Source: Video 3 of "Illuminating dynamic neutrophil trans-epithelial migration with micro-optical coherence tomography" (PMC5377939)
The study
The authors use micro-optical coherence tomography (µOCT), a label-free method with about 1 µm axial resolution, to image cultured human intestinal epithelium (T84 colorectal carcinoma cells grown as a layer on collagen-coated porous Transwell filters) and neutrophils crossing it.

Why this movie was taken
It belongs to the part that tests whether µOCT can follow the epithelial layer itself over time; no neutrophils are described in it. EDTA, which chelates metal ions including calcium, is applied at time 0 (5 mM in the parallel barrier assays; the concentration for the movie is not stated separately). Single panel, XZ cross-section: horizontal is parallel to the filter, vertical is depth. Grey level is back-scattered and reflected light, with no stain or label. The paper describes the filter as two bright lines with a darker area between; the cells lie on it, with their apical surface facing away from it. The printed clock runs from 0 to 120 min over 13 frames, so about 10 min apart. No scale bar is visible.

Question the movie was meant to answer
Does the appearance of the epithelial layer change during exposure to EDTA, and if so how, when and where?

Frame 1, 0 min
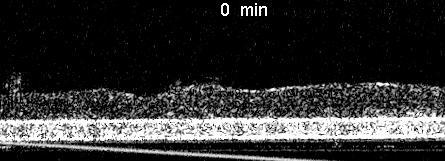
The T84 epithelium is still an unbroken sheet at the moment EDTA is applied, its cells filling the space between the apical medium and the bright two-lined filter across the whole section. It is roughly 25–40 µm tall, if this section shares the scale of the paper's companion scan. In epithelia like this, neighbouring cells are held together by E-cadherin, whose extracellular domains need calcium to stay rigid and bind. Those adherens junctions support the tight junctions that seal the paracellular route, while a contractile actomyosin belt pulls on both. Integrins, which also depend on divalent cations, anchor the basal side to the collagen coat. Chelation should therefore loosen cell–cell contacts first and may later weaken attachment; the experiment asks whether this alters the layer's architecture enough to see without a label.

The cytoplasm and organelles scatter light as fairly even speckle, and no lateral borders or gaps can be resolved, so junctional integrity cannot be read directly. A thin, strongly reflecting apical edge marks the smoother half of the sheet, probably from the index step at the membrane and its microvilli, helped by a surface facing the beam. Elsewhere the sheet is already uneven: a shallow dip adjoins a raised mound with loose material above it, and a tall scattering tuft stands on the thinner end. These are possibly shed cells or mucus, and similar tufts and mounds occur in the paper's companion scan made before EDTA. This unevenness is the baseline, not an EDTA effect.

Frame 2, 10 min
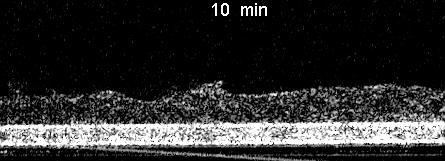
Ten minutes into chelation, the T84 cells still form a continuous layer attached to the filter. The mound, the low bump toward the thinner end and the crest of the thick part each stand about a tenth higher above the filter, while the dips keep their thickness. No gap or basal lift-off is visible, so any early loss of cadherin binding has not yet become large-scale cell separation.

The candidate early change is apical: beside the mound, the thin reflecting edge has become fainter and more broken, a row of small bright patches, and over the whole smoother half it has lost about a sixth of its brightness. Losing E-cadherin contacts would probably let the actomyosin belts contract and the cell tops round up, giving the beam a less even mirror. This comparison is weak, however, because the section itself has moved: the sample sits slightly deeper and further along, and the fine texture of the filter is almost wholly replaced, so these may be slightly different cells. That would also explain why the tuft on the thinner end has faded and why the loose material over the mound now forms a compact tuft at its shoulder.

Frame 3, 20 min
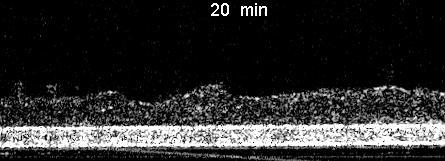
Twenty minutes into chelation, the T84 sheet is still holding together: its cells stay seated on the filter at about the same height above it, allowing for a further small sinking of the whole sample. If cadherin bonds are failing, the cells have not yet pulled apart or lifted off on a scale this section can resolve, perhaps because residual contacts and integrin anchorage still hold them in place.

The apical side is where differences continue. The reflecting edge beside the mound remains patchy, and this time the filter's texture shows nearly the same section as at 10 min, so the break-up was not a one-frame flicker. A short convex arc now stands out on the thicker part of the sheet. Both would fit cell tops beginning to dome as lateral tension is lost, but a small residual shift of the section is not excluded. Two small scattering tufts now stand above the thinner end. The outer one lies where a taller tuft already stood before EDTA acted, so only the inner one is new; it could be a bleb, a loosening cell or mucus. The mound's tuft has lost its compact outline, which favours loose surface material there.

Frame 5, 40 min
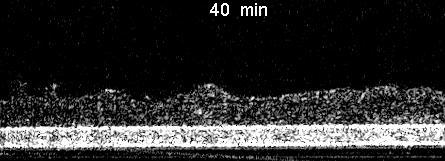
Between 20 and 40 minutes the T84 cells stay seated on the filter at nearly the same height, but their apical surface begins to look divided into separate domes. On the thicker part of the sheet, the outline was still fairly even at 30 minutes; by 40 it shows two neighbouring convex caps, with a curved boundary dipping into the layer beside one of them. The mound's top has also drawn into a narrower, rounded cap. This would fit cells, or small groups of cells, rounding up as cadherin contacts weaken and cortical tension is no longer balanced by neighbours, while basal anchorage still holds. The caps are new in this frame, so they need to persist to exclude a shifted section.

The two tufts over the thinner end have kept their positions for 20 minutes, which makes freely drifting mucus unlikely; tethered mucus, blebs or partly extruded cells remain possible. No through-going gap or basal lift-off is visible.

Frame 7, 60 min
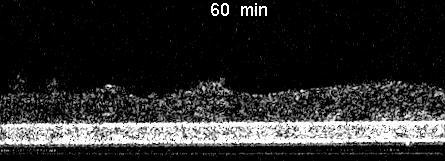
After an hour of chelation, the T84 cells still form one continuous, attached layer, but parts of it have slowly swelled upward. The low bump toward the thinner end stands about a quarter higher above the filter than at 0 min, a gain that built up step by step, and the crest of the thick part about a sixth higher; the dip beside the mound keeps its thickness. The apical reflection over the smoother half has meanwhile lost about a quarter of its brightness while the cell bodies scatter as before. Cell tops doming under contracting actomyosin rings would fit both.

The separate doming I read at 40 minutes has not held: the paired caps had faded by 50 minutes, when the section had moved, and they are still absent now although the section is closer to that at 40. They were more likely a passing speckle or surface pattern than lasting rounding. The mound's narrow cap has given way to a broader, ragged top, and the two tufts over the thinner end remain, evidently tethered. Small bright patches just above the filter resemble earlier scatter, and no dark cleft marks detachment. In T84 cells, one hour without calcium already pulls junction proteins into subapical rings, and in intestinal lines early ring contraction leaves overall cell shape largely intact [PMC1444913]. The junctions here may therefore be open without a visible gap.

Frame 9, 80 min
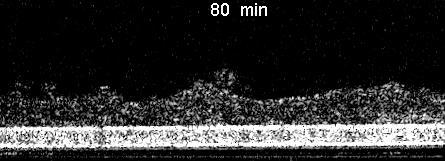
Between 70 and 80 minutes the T84 layer becomes more uneven, after looking much the same from 60 to 70. A rounded, scattering body about the size of a small cell or cell cluster now stands well above the mound's shoulder, where only a small projection sat before. The dips on both sides are slightly thinner, and the thick part now peaks rather than forming one broad dome. This would fit cells rounding up and one beginning to be squeezed out as cadherin contacts fail, with neighbours drawn lower while integrins still hold the base; a bleb or tethered mucus remains possible.

The section has moved since 70 minutes, as the vanished fleck under the filter and the changed filter texture show, so a step-by-step comparison with that frame is unsafe. But the texture now closely resembles that at 0 and 50 minutes, which allows a fairer comparison: at both those times the mound carried no such body, and the dip beside it was about a tenth thicker. Part of the new relief is therefore a change in the tissue, not just different cells. The sheet remains continuous, and no dark cleft separates it from the filter.

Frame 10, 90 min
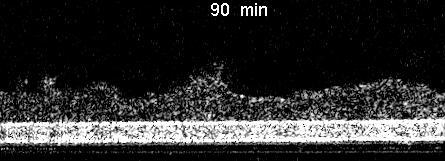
Ninety minutes into chelation, the T84 cells show their increased relief in a second section too. The section has moved back close to the one seen at 60–70 minutes, and compared with that view the dips on both sides of the mound are about a tenth thinner and the mound's ridge and shoulder are higher. Since both views now show thinner dips, a redistribution of cell height is credible, probably from weakened cadherin contacts letting actomyosin tension bunch cells into mounds.

The body above the mound does not appear rounded here: a narrow, broken wisp rises from the shoulder. Because the section changed, this need not mean that the body fragmented; the plane may pass beside it, so extrusion, a bleb and tethered mucus all stay open. On the thinner end, the inner tuft has become broader and about twice as strongly scattering as at 70 minutes, while the neighbouring bump keeps its height but has lost the small bright cap that marked it earlier. Both would fit cell tops loosening or rounding, though mucus could also collect on the tuft. The thick part remains convex at nearly the same height. No gap or basal lift-off is visible, consistent with matrix anchorage still holding.

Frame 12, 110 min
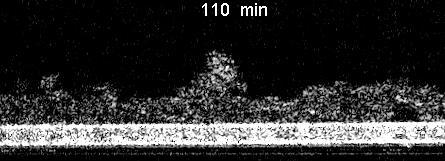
The T84 layer now changes its architecture more convincingly: cells at the mound appear to be rounding up and piling out of the sheet. By 100 minutes a dense, rounded body had replaced the wisp, raising the mound by about half over its earlier ridge to roughly 70 µm, and at 110 it persists, with its shoulder overhanging a dark notch. The filter's texture and the fleck beneath it show that the section has stayed nearly the same since 90 minutes, so this is growth or movement of material into view, not a large section jump. The body is broad, scatters like cells and merges with the mound, which favours extrusion; weakened cadherin contacts would probably let contracting cells bunch and escape upward, though mucus-bound debris is not excluded.

The change is not confined to the mound. The surface of the thick part and of the thinner half has become more ragged, the thick part's edge toward the dip has steepened and risen, and the apical reflection over the dip no longer stands out as clearly from the cells beneath. Under the thick part, a dark pocket opened by 100 minutes and persists just above the filter, capped by a bright oblique boundary. It could be fluid between cells, a vacuole or local basal lift-off, but similar dark hollows occur in the companion scan before EDTA, so it is not a specific sign of detachment.

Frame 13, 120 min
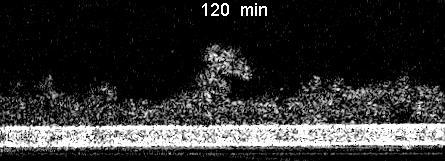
At two hours, the cell-like mass at the mound is peeling away from the T84 sheet while still tethered to it. Its top stands about a tenth higher above the filter, and the notch has opened into clear medium beneath an overhanging lobe, leaving a narrower neck. The section has stayed similar since 90 minutes, so persistence over three frames favours a cluster of cells losing lateral adhesion and being pushed out, probably by contracting neighbours; mucus-bound debris remains possible. The layer below the lobe is unbroken, so no hole has opened there.

The pocket under the thick part is still there, scattering about half as much as the cells beside it, although its bright upper boundary has faded. It has neither widened nor spread along the filter, so it does not become a general basal lift-off. The edge of the thick part continues the rise it began after 90 minutes and now carries a small peak, and the whole apical outline is at its most ragged. The apical reflection is at its dimmest, about a third below 0 min, although filter and cell bodies look slightly brighter, so the loss is not a general dimming.

Overall, the strongest single change is the late mass at the mound, within a broader roughening and dulling of the apical side, while most cells stay attached. The paper's companion scan shows the same difference between before and two hours after EDTA across many sections. Without an untreated layer followed for two hours, EDTA remains the likely but unproven cause.

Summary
T84 cells form a sheet in which E-cadherin needs calcium to hold neighbours together, actomyosin belts pull on those contacts, and cation-dependent integrins anchor the base. EDTA should shift this balance toward separation and rounding. At 0 min the sheet is continuous but already uneven, with a mound, a tuft and a smooth, reflecting apical edge. By 10–20 min that edge is fainter and patchy. From 20 to 70 min the sheet keeps its overall architecture while the edge dims further, and a bump and the thick part slowly rise by about a quarter and a sixth over their starting heights. The separate domes at 40 min do not last. At 80–90 min relief increases, with dips about a tenth thinner; they largely recover later. From 100 min a cell-like mass rises at the mound; by 120 min it stands about twice the mound's original height, overhanging medium on a neck, and the apical surface is ragged over much of the section. Most cells remain seated on the filter, probably because matrix anchorage outlasts lateral adhesion.

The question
Yes. The apical side changes in two ways. Its reflection over the smoother half fades, by about a sixth at 10 min, a quarter at 60 and a third at 120, while cell bodies do not dim. Its outline roughens slowly at first, then clearly from 80 min and most from 100 to 120, strongest at the mound but also elsewhere. Comparing 0, 60 and 120 min shows this best. No through-going gap or spreading basal lift-off appears; one dark basal pocket lasts from 100 to 120 min, but similar hollows exist before EDTA in the companion scan. The section moved at 10, 50, 80 and 90 min, so single-step differences there are weak. However, the sections at 0, 50 and 80 min resemble each other, as do those at 60, 70 and 90–120, and both sets show the fading and the added relief. The companion scan shows duller, rougher apical surfaces throughout after two hours. Junction opening cannot be seen, and without an untreated time course EDTA is the likely, not proven, cause.

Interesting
The mass emerges where the sheet was already mounded and carrying loose material at 0 min. Crowded or weakly attached cells may fail first, though mucus could collect there. Confidence is moderate that the site matters, low on why. Volumetric imaging with membrane, viability and mucin labels, across many mounds with and without EDTA, would test it.

The apical reflection fades before the layer's shape changes strongly. Cell tops may lose tension or microvillar order: in another intestinal line, three hours of a related calcium chelator contracted the actin rings and rounded cells at high dose, and at an intermediate dose the brush border appeared disassembled [PMC12363289]. Confidence is moderate that the fading is real, low on its cause. Simultaneous resistance recording, F-actin and ezrin imaging, and calcium restoration would test this.

The layer beneath the lobe stays unbroken, and neighbouring dips show little lasting thinning. Neighbours may close under departing cells, or the mass may have lain on top or entered from outside the section. Confidence is low. Three-dimensional tracking of labelled cells, with and without myosin inhibition, could separate these.

